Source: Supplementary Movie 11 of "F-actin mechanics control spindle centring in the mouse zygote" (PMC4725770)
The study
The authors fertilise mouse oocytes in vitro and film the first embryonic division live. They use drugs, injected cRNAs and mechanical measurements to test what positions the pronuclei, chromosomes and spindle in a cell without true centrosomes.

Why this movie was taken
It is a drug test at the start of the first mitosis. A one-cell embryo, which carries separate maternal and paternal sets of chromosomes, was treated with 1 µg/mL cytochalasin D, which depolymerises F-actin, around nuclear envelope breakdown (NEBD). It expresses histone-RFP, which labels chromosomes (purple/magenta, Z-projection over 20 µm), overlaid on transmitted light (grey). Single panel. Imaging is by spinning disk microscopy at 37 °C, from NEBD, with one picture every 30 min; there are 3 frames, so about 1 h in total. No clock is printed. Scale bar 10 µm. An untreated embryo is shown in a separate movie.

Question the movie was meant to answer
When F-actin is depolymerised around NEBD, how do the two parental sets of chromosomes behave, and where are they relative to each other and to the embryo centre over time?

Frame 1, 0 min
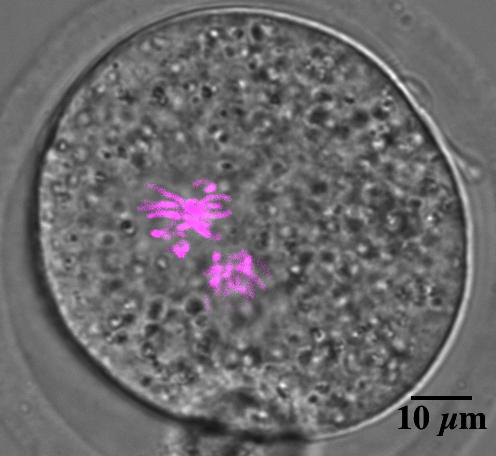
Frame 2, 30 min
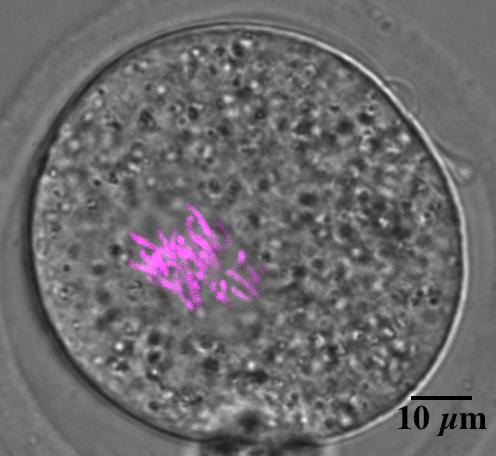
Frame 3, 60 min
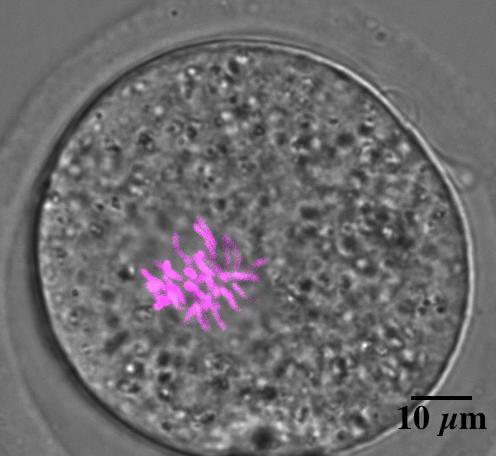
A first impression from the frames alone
Cytoplasmic granules keep their arrangement while the chromosomes rearrange, so the embryo may lack actin-driven stirring. Seen: one dark droplet beside the chromosomes appears recognisable in all three frames. A group of granules (two stacked dark ones with a bright dot) appears in nearly the same arrangement at 30 and 60 min. After whole-cell motion is allowed for, these landmarks move only about a micrometre or so, while the two chromosome sets merge across several micrometres. Established: in mouse oocytes, actin- and myosin-dependent agitation of the cytoplasm contributes to nucleus centring. Inference: under cytochalasin D the cytoplasm may be too quiet to push the chromosome mass inward, while local microtubule forces still gather it. This would give one physical cause for gathering without centring. Identifying granules 30 min apart is uncertain, and an untreated mitotic zygote may be just as quiet.

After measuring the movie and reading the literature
Egg granules stay put without the actin drug too
In a mouse embryo whose actin was dissolved at the start of its first division, most granules kept their neighbours over each half hour, but so did many in three embryos not given that drug, so this stillness alone does not explain why the chromosomes stay off centre.

What could not be tested comes first. No movie tracks granules quickly during mitosis under cytochalasin, focus is uncontrolled, and there is one embryo per condition at this stage. Neither cause nor any ranking of treatments can be settled here.

After fertilisation the mouse embryo gathers two chromosome sets at its centre. With actin depolymerised at nuclear envelope breakdown they gather off centre. The first reader noticed that granules hardly move meanwhile, and proposed that a silenced cytoplasm cannot push chromosomes inward.

The stillness is real in this embryo: 61% and 96% of cytoplasm patches are found again in the two intervals, against 2% by chance, with matched patches scattering by 0.20 and 0.08 µm. The named droplet stays within 0.9 µm, though chance alone would do this in about 6% of tries. It is not uniform: only 24% of patches within 8 µm of the chromosomes survive the first interval, and masking does not cause this.

The stillness does not need the drug. Three of three embryos without cytochalasin show it, in 14 of 18 intervals at 50% or more. The untreated embryo keeps 51% and 59% while its sets merge, with the same disturbed zone near chromosomes, and ends 1.5 µm from its centre.

Several measurements go against a firm dismissal. That embryo began only 2.8 µm off centre, so it had little centring to do. Its next interval matches only 10%, and two nocodazole intervals match 0 and 12%, where registration was poor. The cVCA embryo is still but also 6-8 µm off centre, so it separates nothing. The best cytochalasin intervals (0.92, 0.89) exceed the control's (0.63, 0.61), though cVCA reaches 0.87. One cVCA interval that begins with pronuclei matches 90%, so stillness is not shown to be special to mitosis. Synthetic scrambling confirms the measure responds to 0.7 µm scatter, but half-hour snapshots miss fast agitation about fixed positions.

The source paper gives the flow mechanism to the pronuclear stage, where blocking Myosin-Vb abolishes flows and nearby sets still gather off centre. It reports a threefold rise in mitotic viscosity and attributes off-centre merging to an actin cage under cortical tension. Cytochalasin stilling injected droplets is known in prophase-I oocytes. Only the persistence numbers are new.

Judgement: a correct observation, common to embryos without the drug. That a viscous cytoplasm causes it is inferred; that it causes failed centring is unsupported, not excluded.

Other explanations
1. First reader: CCD silences agitation, causing off-centre merging (about 8%). For: CCD removes cytoplasmic F-actin (Fig. 3e); CCD makes oil droplets almost immobile in prophase-I oocytes (PMC7054987); Myosin-Vb tail abolishes flows and leaves chromosomes about 11 µm off centre, though via the earlier pronuclear step (Fig. 2c,f). Against: persistence in 3 of 3 embryos without CCD; an untreated centred embryo has comparable persistence.

2. CCD quietens residual agitation without driving mis-centring (about 12%). For: best CCD intervals 0.92 and 0.89 against control 0.63 and 0.61. Against: cVCA reaches 0.87 without CCD; contrast, focus and rolling differ, one embryo each.

3. Authors' model for mis-centring: loss of the actin cage carrying cortical tension. For: cVCA cuts tension and puts the merge about 4.9 against 2 µm off centre (Fig. 6a,d). Not tested by these pixels; says nothing of granules.

4. Chance look-alikes or spliced frames (<2%). Against: 61 and 96% against a 2% null; frames differ and chromosomes move.

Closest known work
Nearest: PMC4725770 (source, opened). Same embryos; actin/Myosin-Vb flows centre pronuclei, viscosity rises and beads slow in untreated mitosis, CCD merges off centre. Left as new: only the 30-min persistence numbers in one CCD embryo at NEBD and the comparison embryos.
PMC7054987 (opened at passages): CCD makes droplets almost immobile in prophase-I oocytes; same agitation idea, different stage.
PMC7864974 (opened at passages): CCD blocks pronuclear migration; PIV shows local inward flow but no large-scale flow in zygotes; interphase.
PMC12719554 (opened; commentary on Hernandez et al., original not opened): nuclear F-actin contraction gathers chromosomes after NEBD and is impaired by CCD; no granules.

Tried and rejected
First matching with ±12 degree rotation replaced by FFT registration over ±40 degrees. Texture outline included scale bar and zona; circle fits used instead. Masking as the reason for poor matching near chromosomes: rejected. Stillness as specific to mitosis: dropped, because s16 frames 1-2 start with pronuclei and match 90%, although s10 frames 1-2 match 32%. Ranking drugs by NCC: rejected, n = 1 each with uncontrolled focus. Failed intervals (s10 4-5, s13 1-2, 2-3) cannot be read as stirring or as stillness. Bead speed: falls from 0.56 px/s at 0.6 s to 0.024 px/s at 217 s, so per-frame speed is mostly short-range jitter or localisation error.

